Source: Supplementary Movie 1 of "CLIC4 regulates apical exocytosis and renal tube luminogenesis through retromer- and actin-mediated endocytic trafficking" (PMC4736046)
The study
The authors use CLIC4-knockout mice, cultured kidney epithelial cells and mouse embryonic fibroblasts (MEFs) to ask what the protein CLIC4 does in kidney tubule formation and in membrane traffic through endosomes.

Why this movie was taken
It belongs to the part testing whether CLIC4 has a connection to retromer, a protein complex that sorts cargo on early endosomes. A living MEF was transfected with GFP-CLIC4 and with Vps29-mCherry, a tagged retromer subunit that marks early endosomes here; the paper describes expression as low. The movie caption does not give the MEF genotype. Wide-field fluorescence, 63x oil objective, 37°C. Three panels show the same cell: left, GFP-CLIC4 in greyscale; middle, Vps29-mCherry in greyscale; right, merge with GFP green and mCherry red, so overlap looks yellow. One frame every 2 s for 2 min (61 frames); no clock is printed. Scale bar 10 µm.

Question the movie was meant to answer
Where is each protein in the living cell, and how do the positions and movements of the two signals compare over time?

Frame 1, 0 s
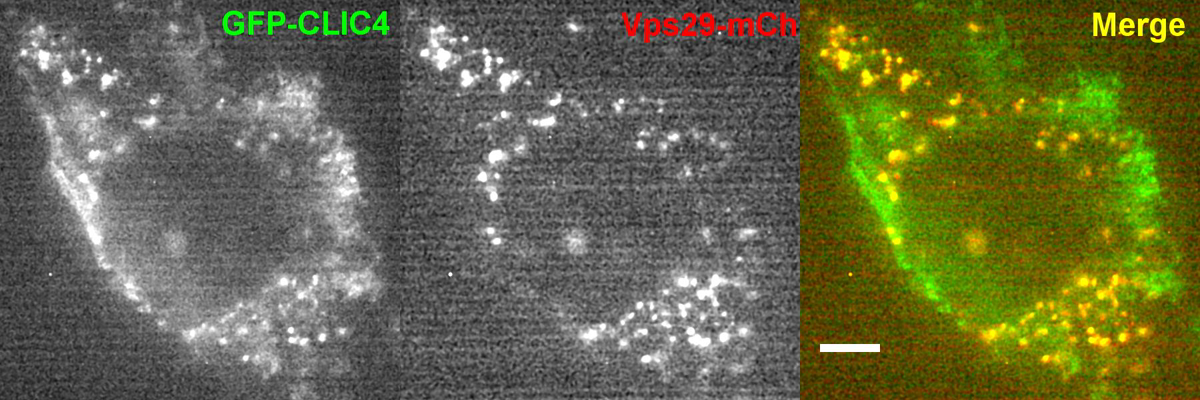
In this fibroblast, internalised membrane proteins reach early endosomes, where they are sent to lysosomes for degradation or retrieved. Retromer, built on a Vps26-Vps29-Vps35 core, assembles on the cytosolic face of endosomes and helps pack retrieved cargo into tubules and vesicles bound for the Golgi or plasma membrane. In other work, endosomes are pulled along microtubules by dynein and kinesins, and branched actin helps shape their sorting domains. CLIC4 is a small protein that exists in soluble form and can associate with membranes and cortical actin. The experiment asks whether it resides on retromer endosomes: if so, the two proteins should travel together, not merely overlap in one snapshot.

At the start, Vps29 marks dozens of discrete endosomes, crowded in two peripheral regions at opposite ends of the cell and sparser around a central area that is probably the nucleus. GFP-CLIC4 sits on most of these same endosomes, but also spreads through the cytoplasm and concentrates along the cell edge, in a long strip on one side and broader, perhaps ruffling patches on the other. Vps29 is nearly absent from that edge, so CLIC4 has a second, retromer-free pool, and GFP bleed-through is unlikely to explain the shared endosomal signal.

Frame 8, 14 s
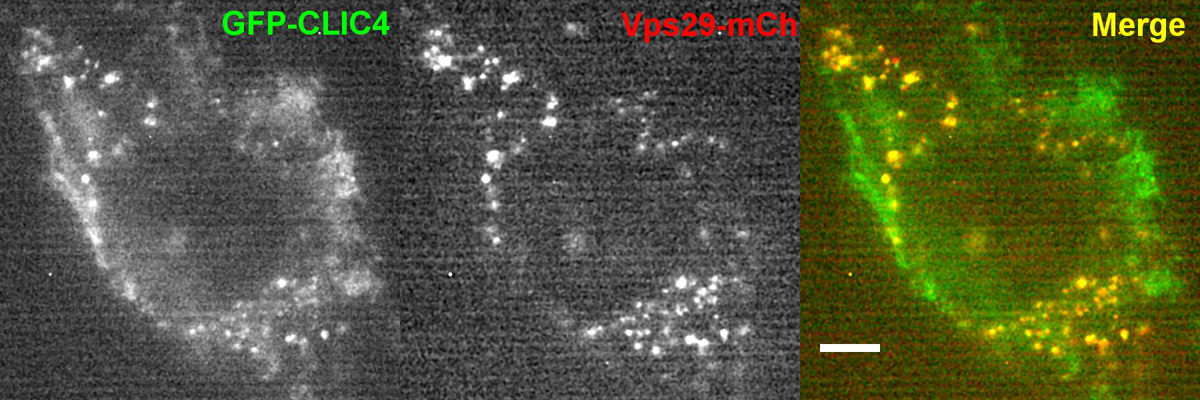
The endosomes shift over short distances while keeping both proteins, which is stronger evidence for a shared compartment than the first snapshot. Beside the probable nucleus, a close pair of Vps29 endosomes rearranges into a line, and the two matching CLIC4 spots take up the same arrangement. Along the same side, most endosomes in a short chain barely move, and CLIC4 marks several of them at matching positions.

In the crowded peripheral group, small endosomes reshuffle by roughly a micrometre while several large ones stay nearly in place. This probably mixes short motor-driven steps with tethering or confinement by the cytoskeleton. Some spots there dim, but in wide-field that could be focus or bleaching, so it does not show retromer or CLIC4 leaving the membrane.

The CLIC4 pool at the cell edge persists as strips and patches with little Vps29. The long strip beside the chain starts to kink, with one stretch moving outward by up to about 1 µm by 14 s, probably as a small membrane bulge or fold. The endosomes beside it make no matching outward move, so this pool is not simply carried by them.

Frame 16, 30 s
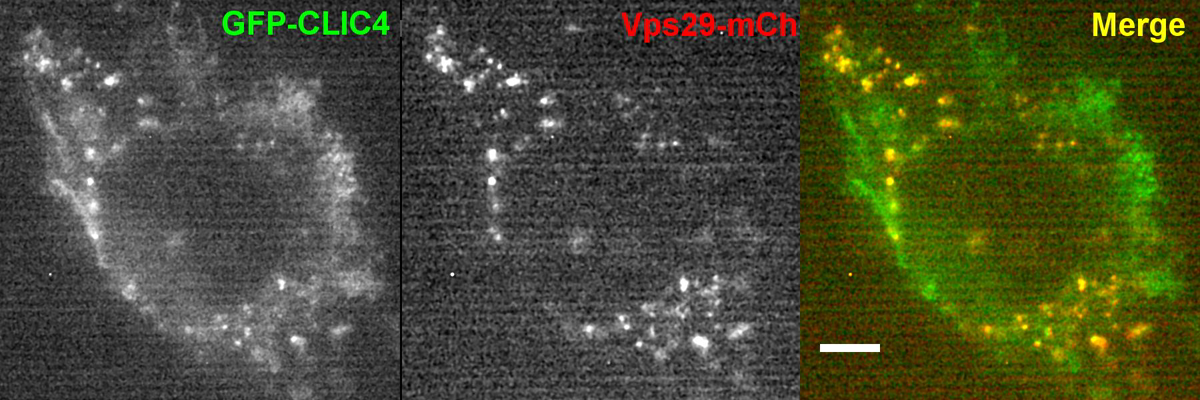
Endosomes in the crowded group regroup, and CLIC4 stays with the Vps29-marked ones that can be followed. Two large neighbouring endosomes draw closer, from about 2 to 1.5 µm between centres, until Vps29 shows what looks like a single bright body. CLIC4 still shows a bright and a dimmer lobe at 30 s, so two endosomes touching or overlapping in depth is a better reading than fusion. The line of small endosomes nearby breaks into fewer, separated spots, and one bright endosome blurs out from about 20 s. Blurring suggests movement out of focus rather than retromer falling off the membrane.

Above the probable nucleus, small endosomes form a short row of three with matching CLIC4 spots. The nearby pair looks stretched sideways in both channels, from motion during exposure, tubulation or a second endosome close beside each.

The chain beside the nucleus shifts by only about a micrometre or less, probably because it is tethered or between motor-driven runs. CLIC4's edge strip is less still: its kinked stretch has bulged outward by about 1.5 µm since 14 s and the strip is starting to divide into two segments, again without matching Vps29. The retromer-poor cortical pool therefore remodels, perhaps as the membrane folds or protrudes.

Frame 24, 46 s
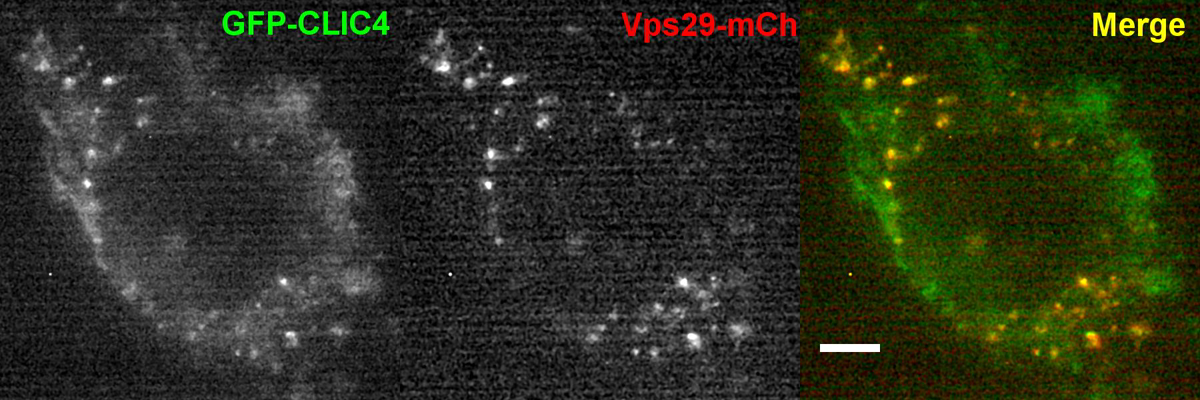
One early endosome in the crowded group makes a directed run, taking CLIC4 with it. It first separates from a close neighbour, from about 1.5 to 2.5 µm by 36-38 s, then between about 38 and 44 s moves some 3 µm away from the group's centre, at up to about 0.7 µm/s, and stops. A microtubule motor probably pulls it; in other cells, tracked early endosomes mainly move short distances with occasional longer, faster excursions (PMC3167862). The CLIC4 spot is slightly ahead during the run, as expected if the two channels were exposed one after the other.

The two large touching endosomes look lobed in Vps29 at 36-38 s and turn about each other by roughly 40° while staying about 1.5 µm apart in both channels, so they are in contact rather than fused. The bright endosome that blurred out from about 20 s sharpens again in both channels by 44-46 s, which supports loss of focus over loss of either protein. The chain's second endosome shifts by less than a micrometre or so, with its CLIC4 spot following.

CLIC4 dims by about a fifth along both sides of the cell edge and over the probable nucleus alike, so bleaching or a change across the whole field explains it better than selective release. The bulging strip is by now two segments, while the patches on the opposite side keep their layout.

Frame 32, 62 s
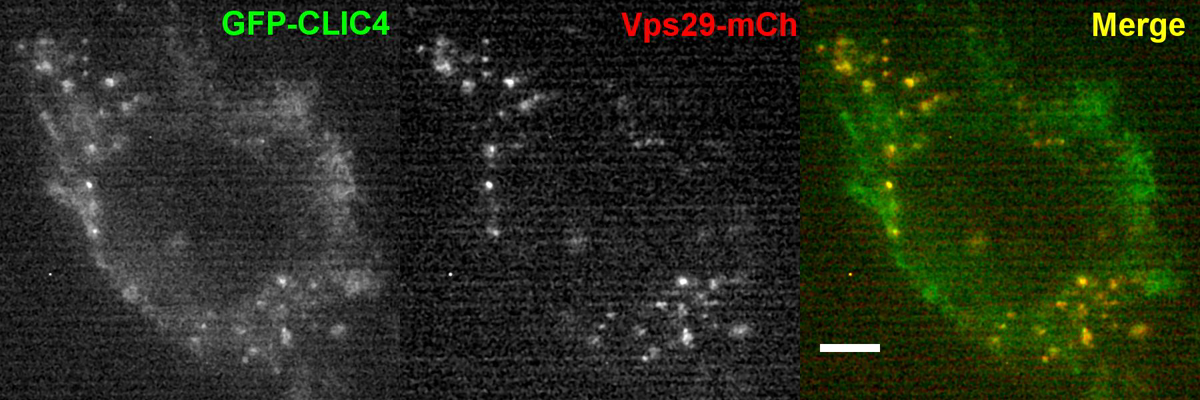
Motors are probably moving some endosomes beside the probable nucleus, and CLIC4 goes with them. In the stacked Vps29 pair, the lower endosome travels about 4 µm, fastest at about 0.5 µm/s between 48 and 54 s, and slides up alongside its more stable partner rather than straight into it. The distance between their centres falls from about 3.7 to 2 µm by 58-60 s, leaving an oblique, elongated body, and the CLIC4 spots realign along the same path. This could be docking or close passage; fusion is not resolved. The chain is not wholly static: its far endosome slides about 1.5 µm toward its neighbours, again with its CLIC4 spot.

A bright endosome nearby carries a faint Vps29 tail of about 3 µm until about 56 s, which has mostly gone by 60 s; CLIC4 along it is weaker. A retromer-coated tubule would look like this, but so would a small vesicle lying close by.

The two touching endosomes in the crowded group are now stacked in an elongated body that still has two lobes in CLIC4. CLIC4's edge strip stays in segments around its bulging patch, with no matching Vps29.

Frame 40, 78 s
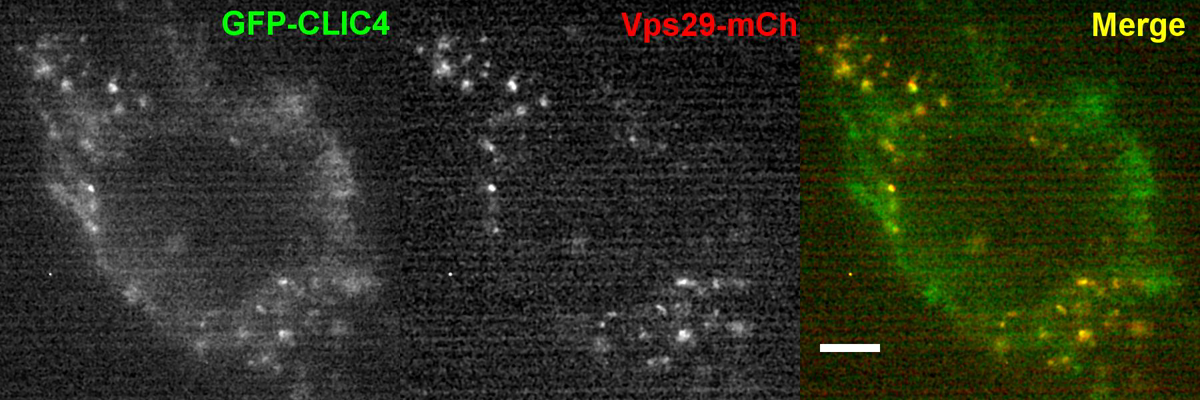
The two endosomes that had come together as an oblique body beside the probable nucleus part again: by about 68 s they are separate, and at 78 s they lie roughly 4 µm apart. Two CLIC4 spots separate with them. This argues against fusion and fits a brief contact or close passage, probably ended by motors pulling on one or both endosomes.

In the crowded group, the two large touching endosomes behave differently: they turn from stacked to side by side between about 64 and 76 s, and CLIC4 shows both lobes, so they stay together without merging. A bright endosome near them becomes drawn out sideways after 70 s, from a close neighbour or a short tubule.

The short row above the probable nucleus breaks up. One Vps29 endosome stands apart from about 68 s and keeps a faint CLIC4 partner, while its neighbours fade; one is distinct again at 78 s, so focus is a likely reason. The chain's middle endosome holds nearly steady while those flanking it dim in Vps29, so loss of retromer need not be invoked.

CLIC4's straight edge segment loses definition, but the retromer-poor patches across the cell persist.

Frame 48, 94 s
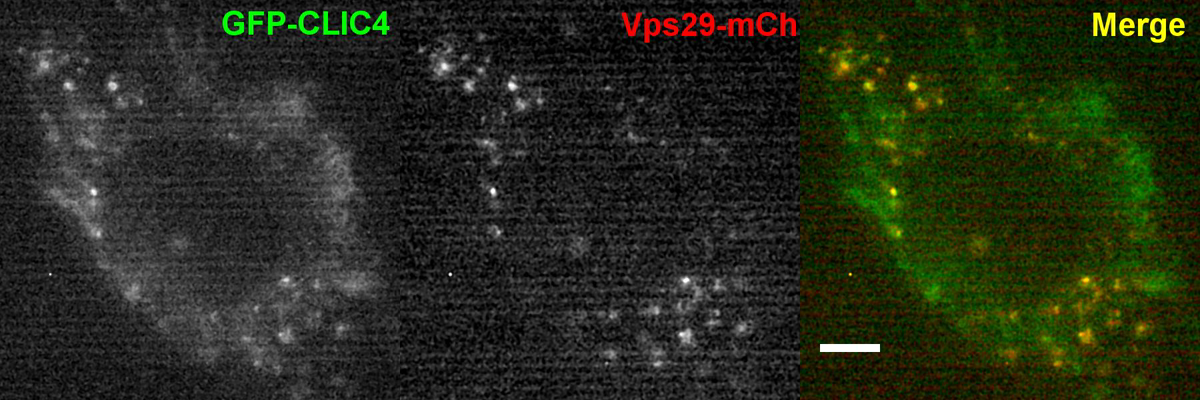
Early endosomes keep making short moves and contacts, without long runs, and CLIC4 stays on those that can be followed. In the crowded group, the endosome that was drawn out sideways is compact again by about 84 s, while its CLIC4 spot persists. A short tubule retracting or detaching would do this, but so would a neighbour moving away. Close by, two small endosomes briefly line up as a thin link at 84-86 s, then look separate again, more like another passing contact than fusion.

An outer endosome of this group sharpens in both channels by 94 s, and the chain's end endosome, faint around 86 s, becomes distinct again. These recoveries support movement in and out of focus over retromer cycling off the membrane. In the opposite group, one endosome shifts about 1 µm toward its bright, stable neighbour, and its CLIC4 spot follows.

CLIC4's edge patches persist without matching Vps29, so the second pool remains distinct.

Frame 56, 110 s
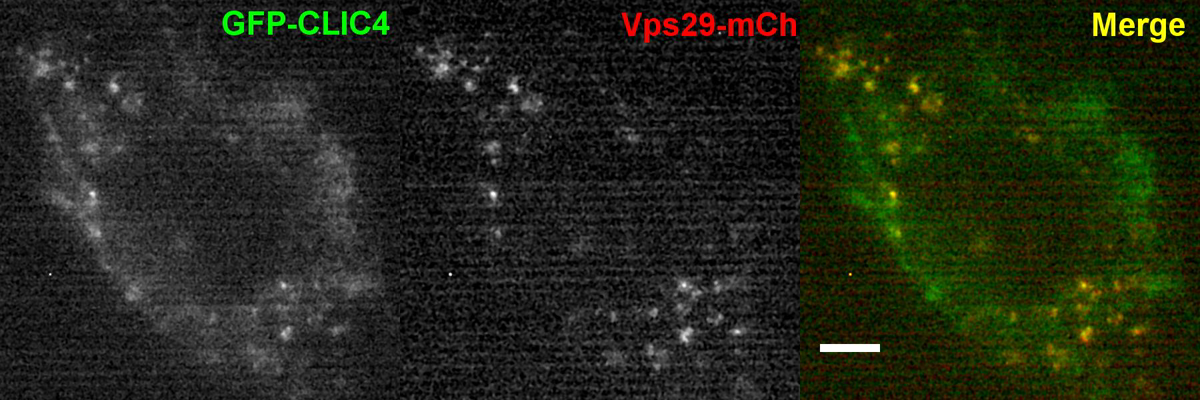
Early endosomes go through another short contact and separation, and CLIC4 follows. In the group just beyond the end of the nuclear chain, Vps29 links a bright endosome to its dimmer neighbours in a slanting line from about 96 to 104 s, and CLIC4 is drawn out the same way. By 108-110 s, the bright endosome stands apart again, next to a broad, hazy body labelled in both channels. The link could be a small endosome passing between them or a short tubule. The haze could be clustered vesicles or an endosome leaving focus, so it does not establish fusion or swelling.

Above the probable nucleus, a faint Vps29 streak of roughly 4-7 µm appears around 100-104 s, then mainly its lower spot remains. A tubule or a row of small endosomes would fit. CLIC4 marks the lower spot, but along the rest of the streak it cannot be told from the background.

The chain mostly holds its place. In the opposite group, one endosome is hazy in both channels while another farther out stays sharp, so endosomes lie at different depths and haze alone does not show loss of either protein. CLIC4's retromer-poor edge patches persist.

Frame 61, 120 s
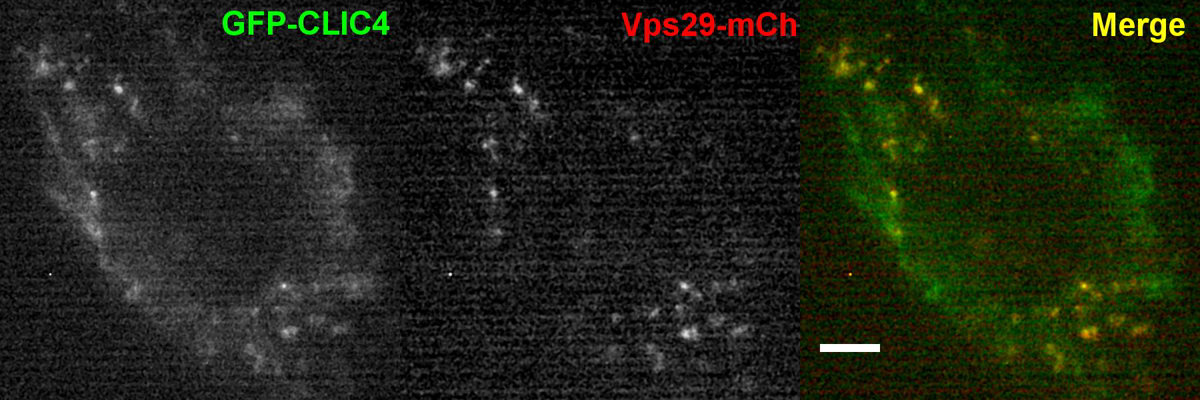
Early endosomes keep CLIC4 through one last rearrangement. Beyond the end of the nuclear chain, the hazy body beside the bright endosome resolves from about 114 s into smaller spots, which by 118-120 s form a slanting line with it in both channels. That fits clustered vesicles returning to focus, or one endosome changing shape, and weakens swelling as an explanation.

In the opposite group, the two large endosomes that have touched since about 30 s lie side by side, with both lobes visible in both channels at 114-120 s and centres about 1.3 µm apart. Contact without visible fusion for about 90 s fits tethering, although overlap in depth is still possible.

Above the probable nucleus, the remaining Vps29 spot keeps its CLIC4 partner. The chain's brightest endosome has crept about 3 µm since 0 s, and its CLIC4 spot has followed within a fraction of a micrometre. CLIC4's edge strip sharpens into thin lines without Vps29, perhaps membrane folds or a focus change.

Over two minutes, shared movement supports CLIC4 residing on retromer endosomes, alongside a separate cortical pool. It does not show that CLIC4 binds retromer or is needed for sorting; tagged proteins in one cell cannot settle either.

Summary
Early endosomes sort internalised membrane proteins, and retromer on their cytosolic face helps retrieve cargo from degradation. In this fibroblast, Vps29 marks endosomes crowded in two peripheral groups and sparser around the probable nucleus. At 0 s, CLIC4 sits on most of them (about four in five), in the cytoplasm, and along retromer-poor parts of the cell edge. Over two minutes, the endosomes mostly make short moves and brief contacts, probably through microtubule motors and cytoskeletal confinement, and CLIC4 follows those that can be tracked. One endosome runs about 3 µm between 38 and 44 s, at up to about 0.7 µm/s, with its CLIC4 spot. Two large endosomes come together by 30 s and turn about each other, but stay two-lobed to 120 s. Beside the nucleus, one travels about 4 µm to lie alongside another by about 60 s; they are separate by 68 s and about 4 µm apart at 78 s. The chain keeps its order, though its brightest endosome creeps about 3 µm. Both signals dim by 120 s, so bleaching and focus limit late comparisons. The edge pool persists but remodels: its strip starts to kink by 14 s, bulges outward by 30 s and is in segments by about 46 s.

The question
The movie answers most of this clearly for this cell: CLIC4 and Vps29 share many endosomes, and CLIC4 also occupies a separate edge pool. The 0 s frame shows both distributions best. The run at 38-44 s, the approach at 46-60 s and the paired separation at 68-78 s show that the signals move together; the chain still matches at 94 and 120 s. Comparison is only partial for faint endosomes, such as some in the row above the nucleus, and for tubules, which wide-field does not resolve. Co-movement places both proteins on the same or tightly attached compartments. It does not show binding, a role in sorting, or whether endogenous CLIC4 behaves this way.

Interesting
First, the CLIC4 edge strip bulges outward by about 2 µm and divides without recruiting visible Vps29. It could mark cortical actin, membrane folds or ruffles. In dividing cells, CLIC4 works with ezrin to link the plasma membrane to cortical actin (PMC6933522), but purified CLIC4 does not bind F-actin (PMC6302171), so any link to actin here may be indirect. I am confident in the separate pool, but not in its nature. TIRF with membrane and actin markers, photobleaching recovery, and acute actin disruption would test this.

Second, endosomes meet and either part, most clearly at 60-78 s, or stay touching without merging, as the large pair does for about 90 s, while keeping both labels. Contacts could allow exchange without full fusion, or the endosomes may simply lie at different depths. I am fairly sure of the approach and separation, unsure of contact. Fast volumetric imaging with photoactivatable cargo in one endosome would show whether material transfers.

Third, the chain between the nucleus and the CLIC4-rich edge keeps its order while endosomes in the peripheral groups reshuffle, although its members do creep. Tethering, narrow cytoplasm or few motor runs could explain this. Confidence is moderate, with few endosomes in one cell. Tracking many cells with labelled microtubules and actin, then depolymerising each, would separate these.

